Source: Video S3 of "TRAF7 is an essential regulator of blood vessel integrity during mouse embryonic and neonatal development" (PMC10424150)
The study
The authors delete Traf7 in mice, in the whole body or in endothelial cells only, and examine embryos and pups to learn what this adaptor protein does in development.

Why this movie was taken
It is one of five movies of E9.5 littermate-stage embryos, two wild type and three global knockout (Traf7GLOko, made with E2a-Cre), used to judge whether embryos were viable at this stage, scored by whether a heartbeat is seen. One whole, unstained embryo is shown in side view on a dark background, in a single panel. There is no fluorescent marker; colours are those of the tissue and the lighting. Still images in the study came from an AmScope microscope with a digital camera; movie settings, frame interval and scale are not given.

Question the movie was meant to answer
Does any part of this embryo move during the recording, and if so where and in what pattern?

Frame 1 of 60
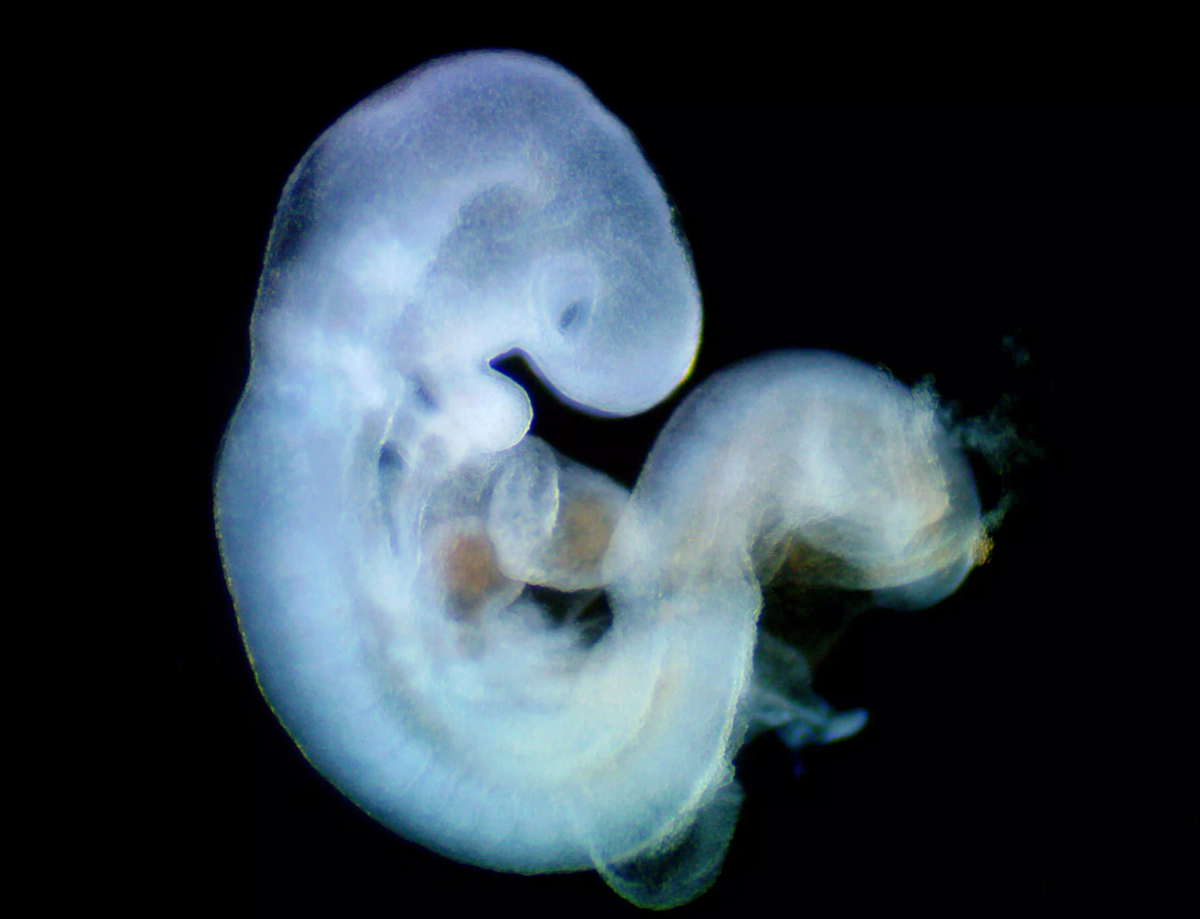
This is a whole mouse embryo at about E9.5, already turned and curled, when survival depends on a working circulation. The brain vesicles, the eye rudiment and the first pharyngeal arch are formed, somites segment the trunk, and the tail curves up in front of the belly. Beneath the arch lies the looped heart. In normal embryos of this age, its muscle fires spontaneously, without nerves, and contraction sweeps from the venous inflow and atria through the ventricles to the outflow tract, pushing primitive red cells through embryo and yolk sac.

The experiment asks whether this pump still works, probably without TRAF7, an adaptor and ubiquitin-ligase protein. A rhythmic, ordered beat would show viability; stillness would suggest arrest, although cooling and dissection can also slow a heart.

The embryo is well shaped, with smooth contours and no obvious tissue breakdown apart from torn membranes, probably amnion and yolk sac. Haemoglobin makes blood visible in two heart regions, probably the atrial or inflow end near the body wall and a ventricle farther ventrally, while the pale chamber between them, perhaps the right ventricle or outflow tract, holds little. So blood has formed and reached the heart, but one frame cannot show whether it is beating.

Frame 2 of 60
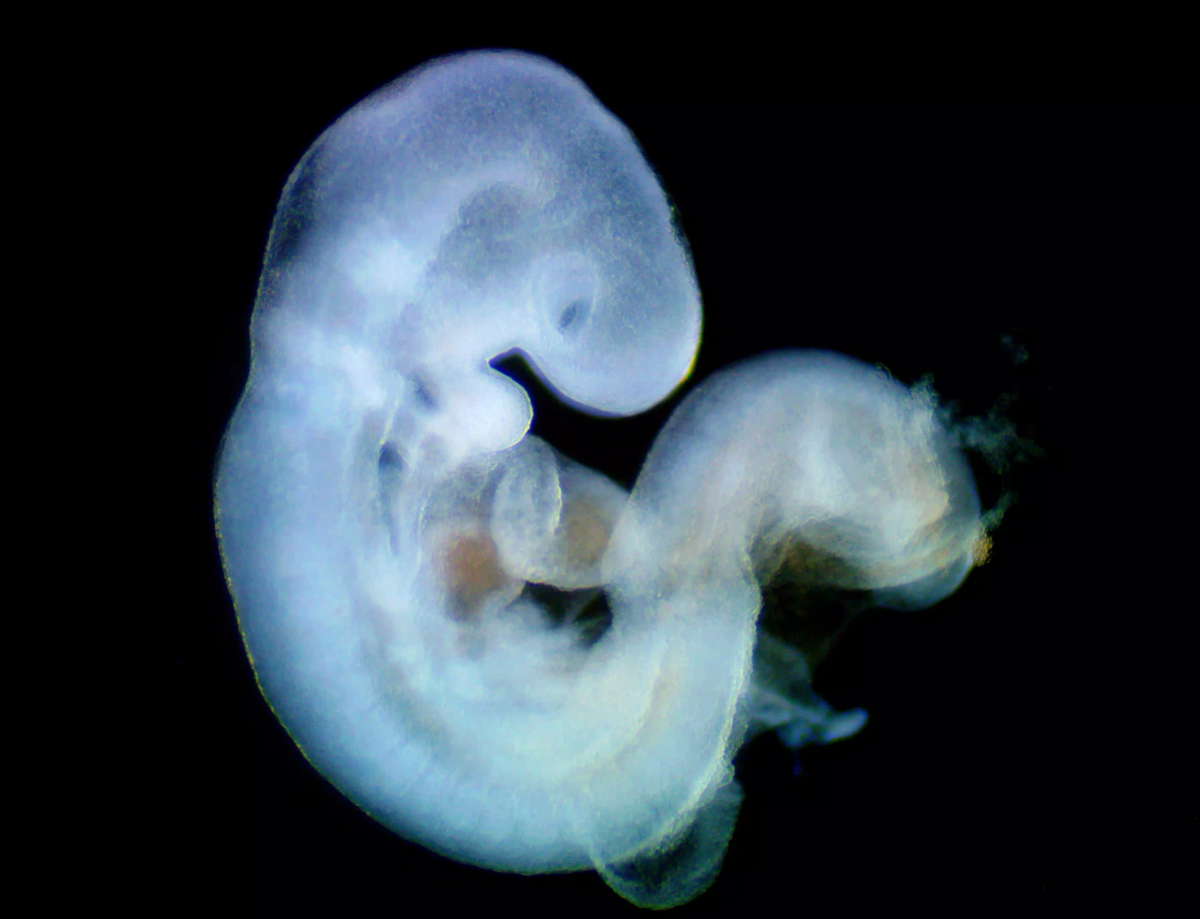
The heart has probably begun a small contraction. The blood-filled ventricle draws in, with its upper and lower walls about 3% closer together and its blood patch paler. The head, first arch, somites and tail hold still, so drift of the whole embryo would not explain a change confined to the heart.

If this is a beat, calcium entry and release in the cardiomyocytes is shortening their young sarcomeres and squeezing blood out of the ventricle. The pale chamber beside it is carried slightly away from the body wall as a whole and widens too little to call filling, so its motion does not show where the blood went. The atrial blood turns slightly redder, as it would if the atrium were filling while the ventricle empties, but two frames cannot show which chamber fired first.

The shift is small, and a single displacement could be passive. Relaxation and a repeat in the same place would establish a heartbeat, and visible wall motion alone would not prove effective circulation.

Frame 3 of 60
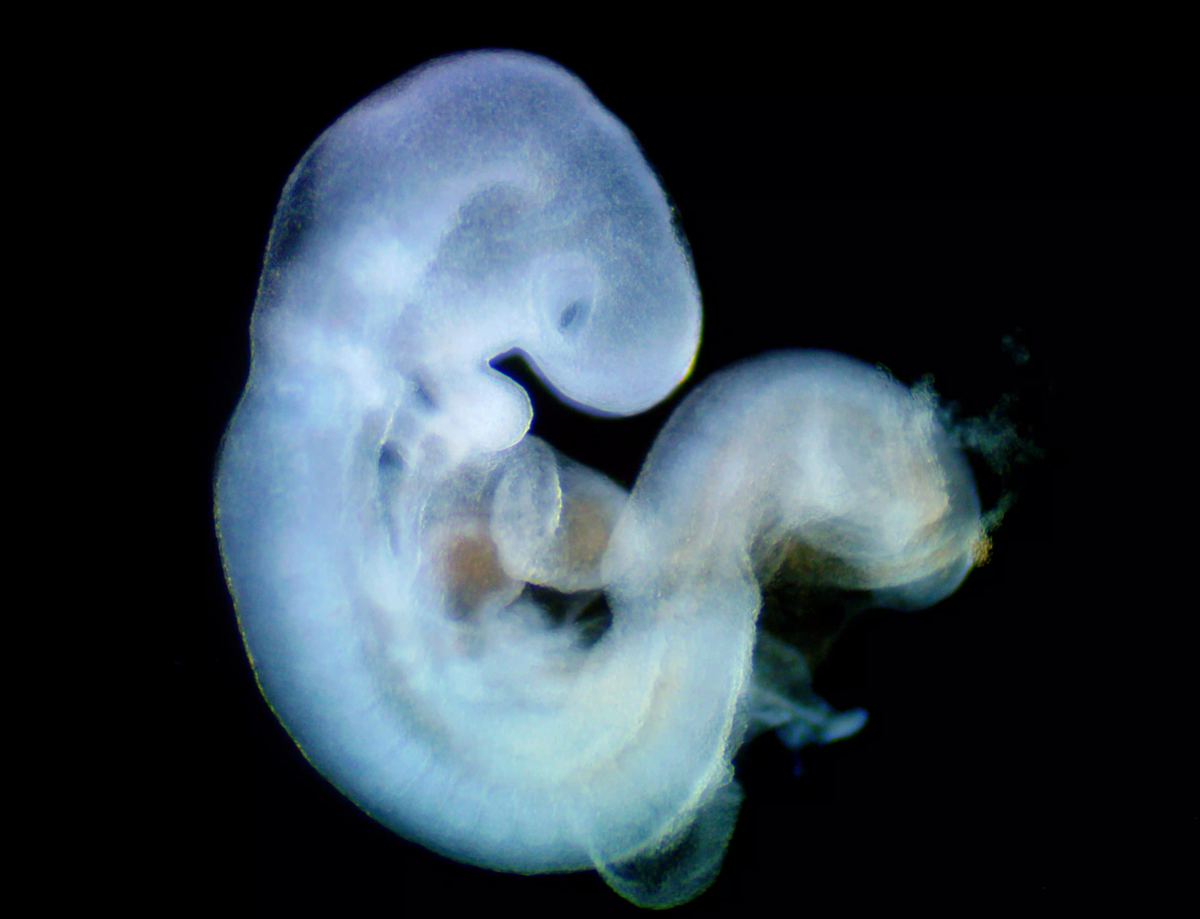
The ventricle is relaxing and refilling, the return stroke expected after the contraction in the previous frame. Its lower wall bows outward again and its blood patch deepens a little, as more haemoglobin-filled primitive red cells lie in the light path. The head, first arch, somites and tail stay in place, so the movement still belongs to the heart.

In relaxing cardiomyocytes, calcium is pumped back into stores and out of the cell, cross-bridges release, and the thin wall yields to incoming blood. The atrial blood becomes duller while the pool keeps its outline, which could mean the atrium is passing blood onward as the ventricle fills, but blurring through overlying tissue makes this uncertain. The pale chamber barely changes.

An inward movement followed by recovery makes a passive nudge less likely and favours a beat. One small cycle does not establish rhythm, atrium-to-ventricle order or useful blood flow.

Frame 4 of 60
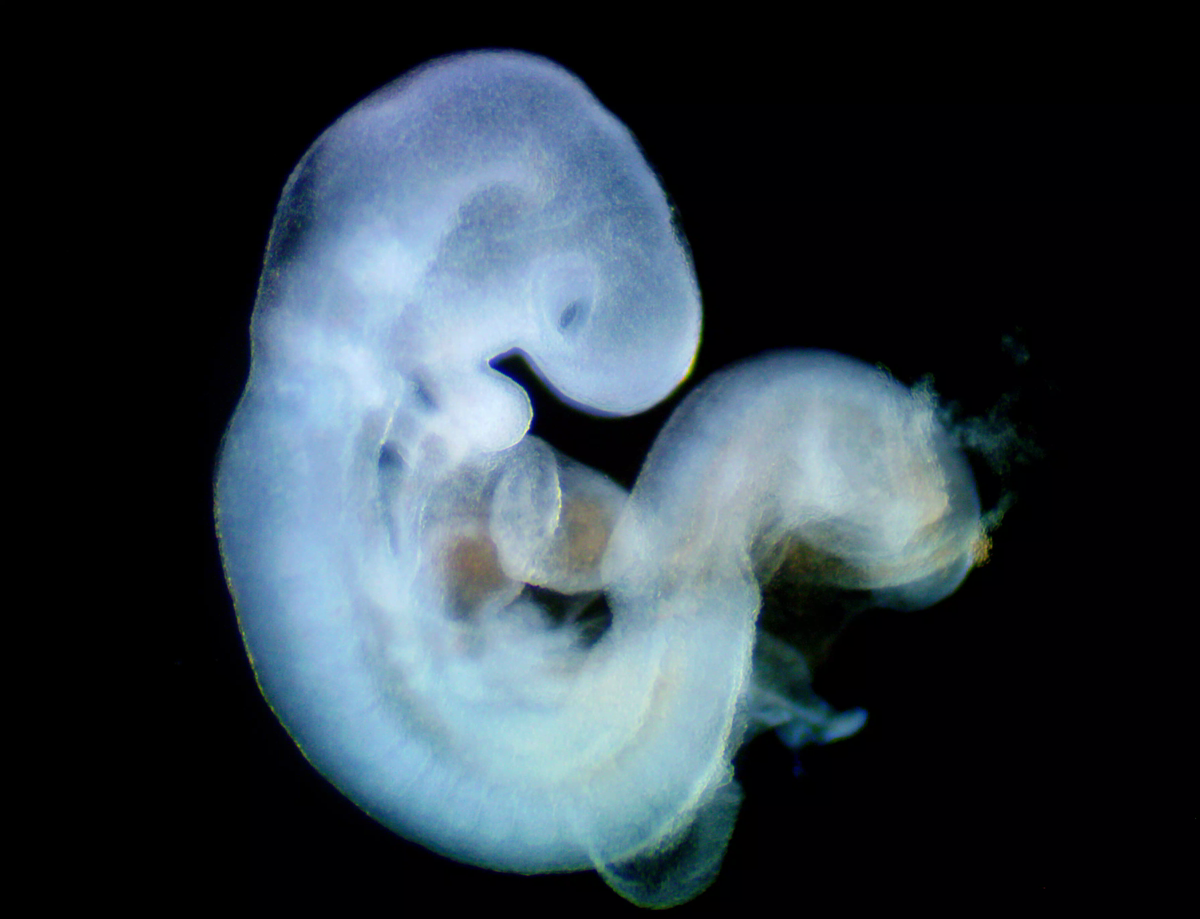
The ventricle completes its filling and reaches its fullest state so far. Its lower wall bows further outward, its walls now stand about 6% farther apart than at the contraction two frames ago, and its blood patch is redder. Over the same two frames the atrial blood loses much of its red and becomes dull, so the two chambers change in opposite directions.

This is what blood passing from atrium to ventricle would look like: relaxed ventricular muscle yields while inflow muscle shortens behind it. The atrial reading is the weaker half, because the pool keeps nearly the same outline and is seen through the body wall, so depth or tilt of the chamber could also change its tint.

The head, first arch, somites and tail still do not move. One emptying and one refilling are now complete, in a smooth progression over successive frames. A heartbeat still needs the ventricle to draw in again at the same place.

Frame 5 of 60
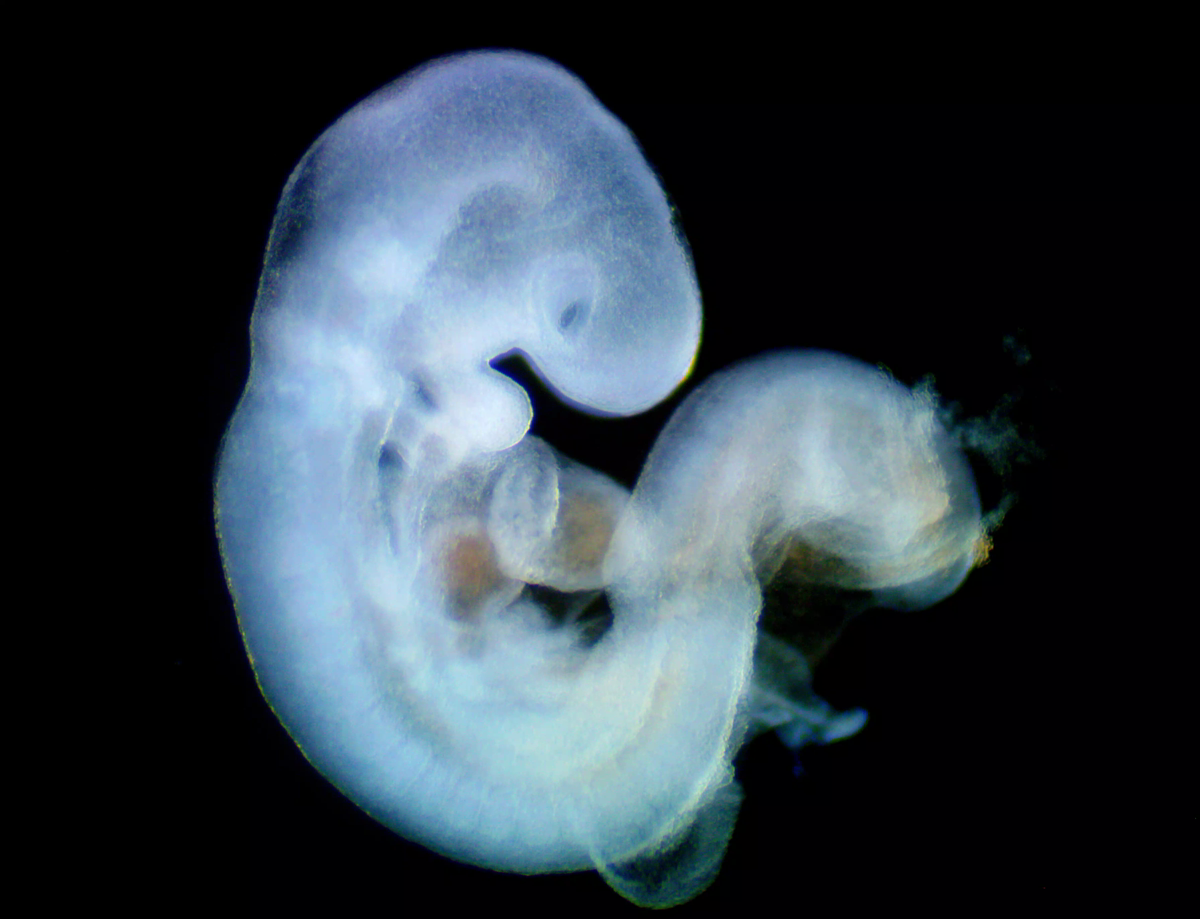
The ventricle is starting a second inward stroke, so the heart is repeating its cycle. Its lower wall rises again, and the ridge between ventricle and pale chamber swings back toward the body wall, close to where it stood in the first frame. The atrial blood, dull a frame ago, reddens again. The head, first arch, somites and tail stay fixed, so the heart is moving on its own.

A return to the starting configuration about four frames later favours spontaneous, pacemaker-driven shortening over a passive nudge, which would not reverse and recur in place. Reddening of the atrium as the ventricle draws in fits the inflow end refilling while the ventricle contracts. The ventricle's blood patch has hardly paled yet, so this is early in the stroke and little blood need have left. With about one frame for each quarter of the cycle, the movie cannot time the wave from inflow to outflow.

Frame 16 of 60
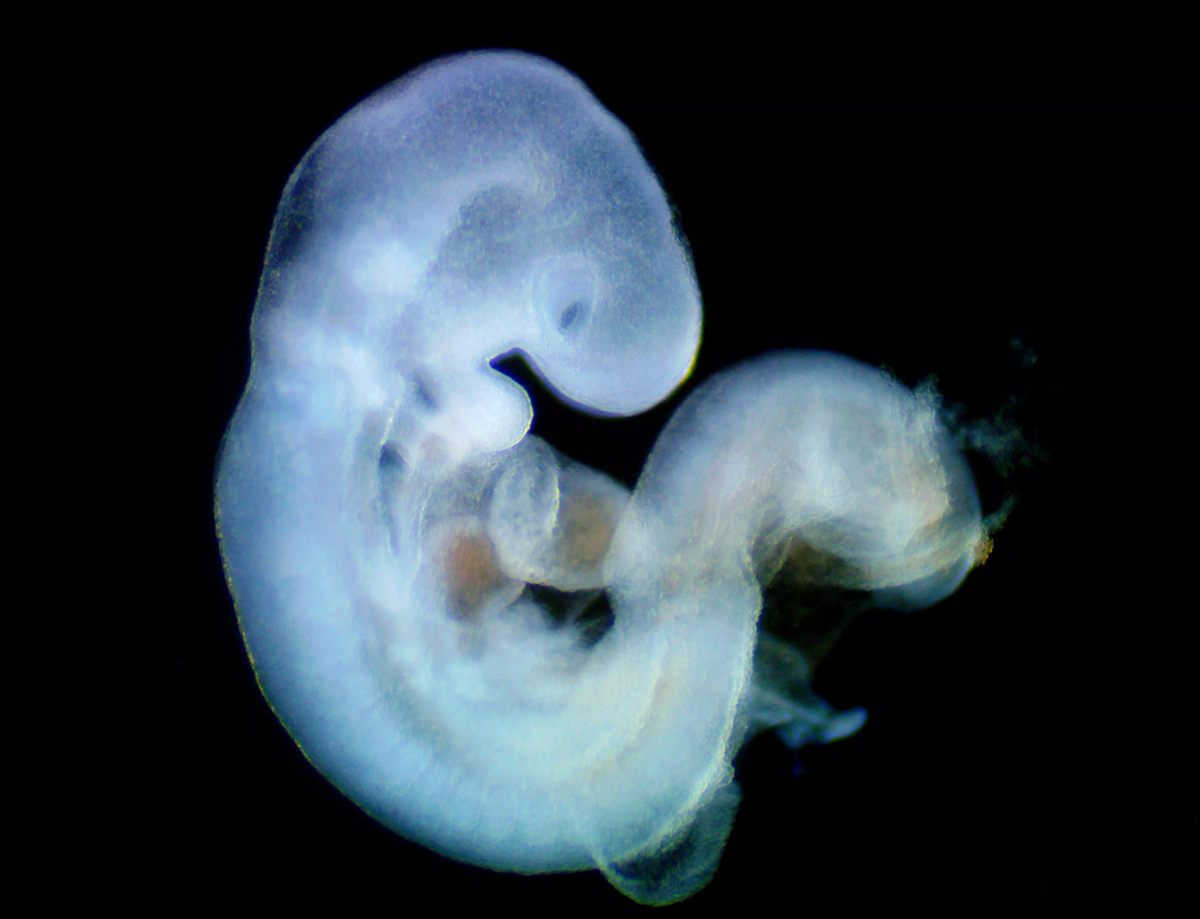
The heart has kept beating, with three more full cycles since the early frames. The ventricle is fullest around frames 8, 11 and 15 and drawn in around frames 6, 10 and 12 to 14, so each beat takes about three to four frames. At frame 16 a new inward stroke has begun: the lower wall has risen, the ridge beside the pale chamber has swung toward the body wall, and the atrial blood is reddening. The head, first arch, somites and tail hold still.

Recurrence at a steady interval, in the same walls, is what a working pacemaker and conducting myocardium would produce. The strokes are shallow in this view, and neither chamber empties fully, so they do not show how much blood is pumped.

A blood patch behind the first arch reddens steadily without pulsing, and another becomes clearer where the tail crosses the trunk. Red cells are probably collecting in small vessels there. The whole field brightens briefly around frames 9 to 11, which is lighting rather than blood.

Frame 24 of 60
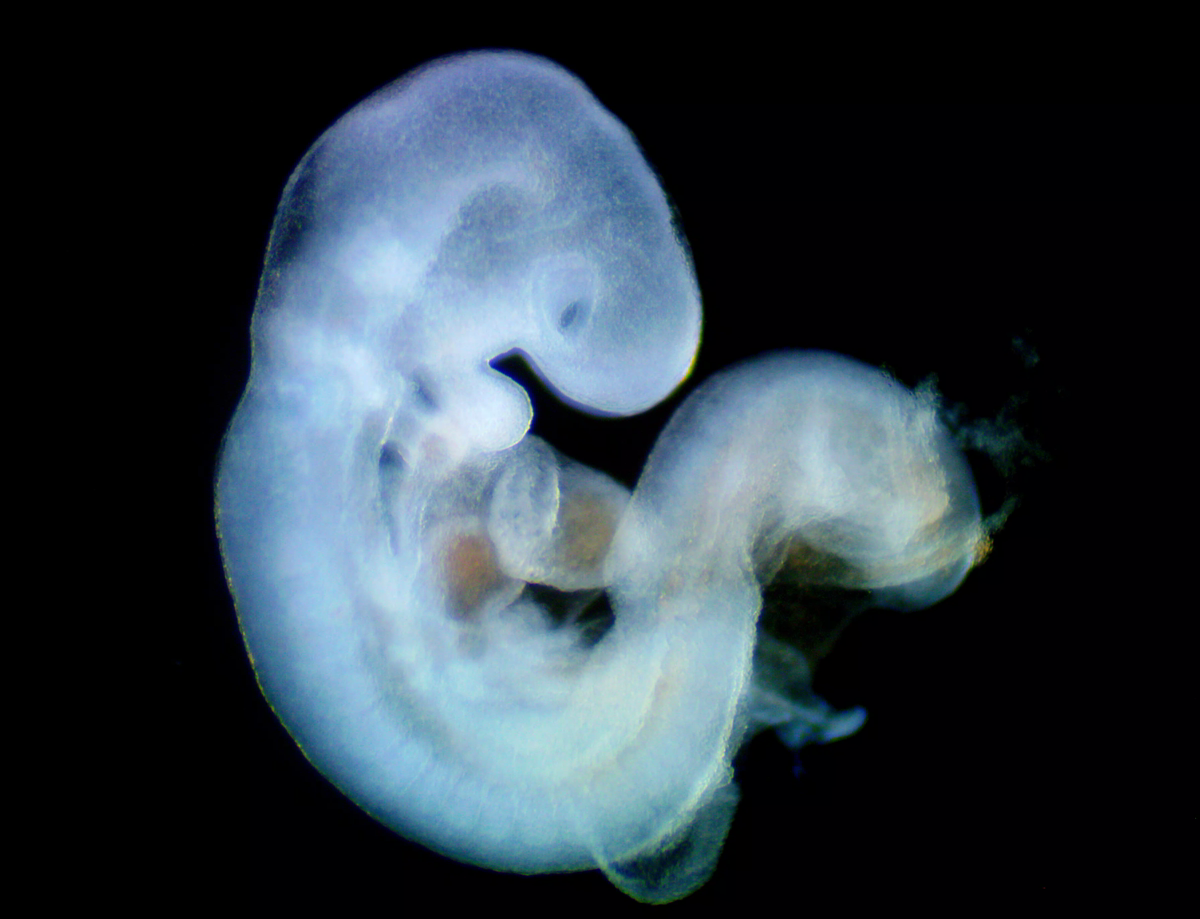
The heart goes on beating through two more cycles. The ventricle is fullest around frames 18 to 19 and 22 and drawn in at 17, 20 to 21 and again at 24, where the atrial blood is at its reddest. The movement stays confined to the heart while the head, first arch and somites hold still.

The chambers alternate: the atrial blood reddens as the ventricle draws in and dulls as the ventricle fills. That opposition fits blood entering the atrium during ventricular contraction and leaving it during ventricular relaxation, although tint through overlying tissue is only an indirect sign of filling. Each stroke shifts the ventricle's lower wall by only a few percent of the chamber's height, and both chambers keep blood throughout.

Where the tail crosses the trunk, the blood patch has crept a short way toward the trunk, and a second patch is starting to redden ahead of it. Red cells there are probably drifting slowly along a small vessel. The somites, head and trunk remain intact.

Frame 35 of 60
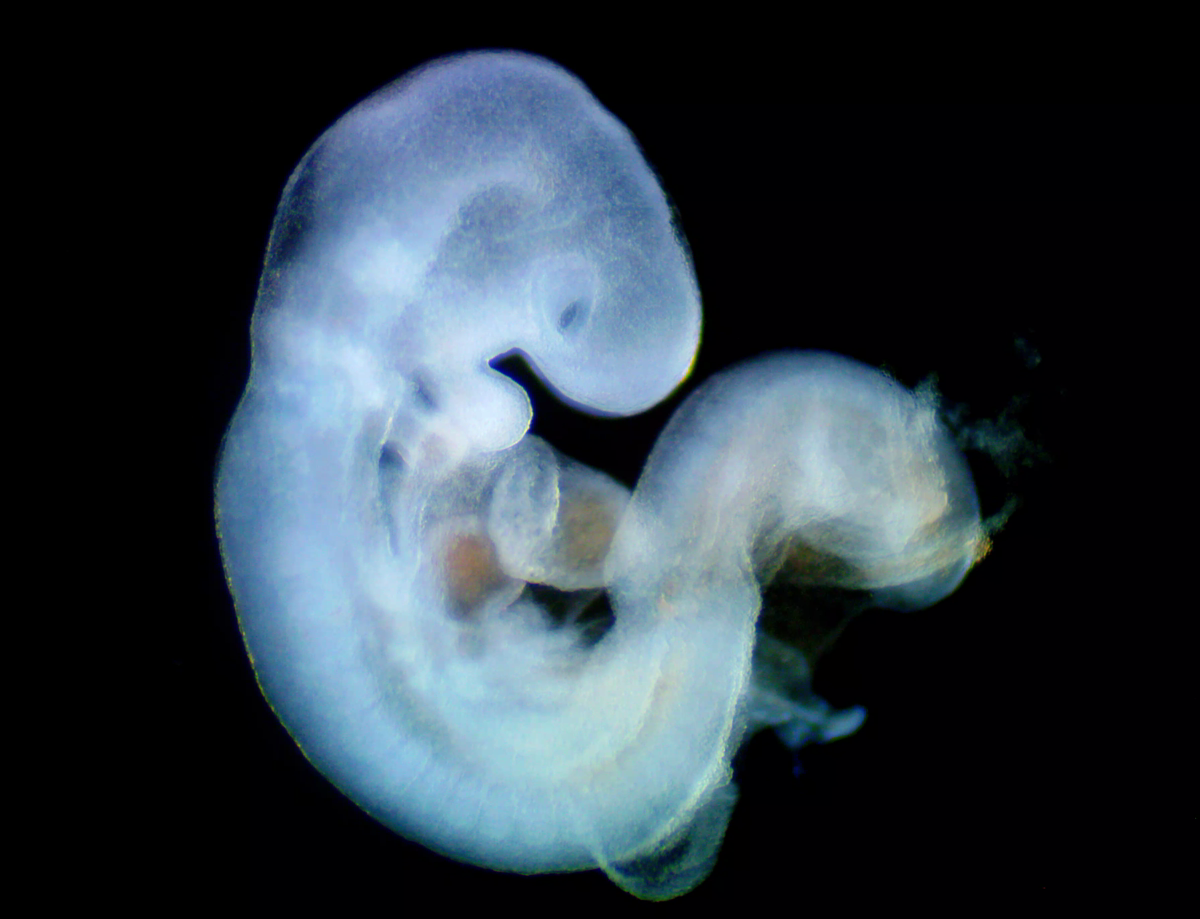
The heart beats through about three more cycles without slowing. The ventricle fills fully around frames 26 to 27, 30 and 34 and draws in around 28 to 29, 32 and, now, 35. Frame 35 catches contraction in progress, with the lower wall raised, the ridge near its body-wall limit and the atrial blood bright again.

The chambers return to the same two states each time, so there is no lasting emptying, swelling or shift of blood between them. That is the expected balance when each beat's outflow is matched by refilling, and it is also why separated frames can look alike.

Where the tail crosses the trunk, the blood patch on the tail side fades while the one nearer the trunk strengthens, so red cells appear to have moved from one to the other. This creep is far slower than the beat and does not pulse with it, so it could be sluggish flow, passive drainage or slow seepage. The somites, head and trunk keep smooth contours, with no obvious new breakdown.

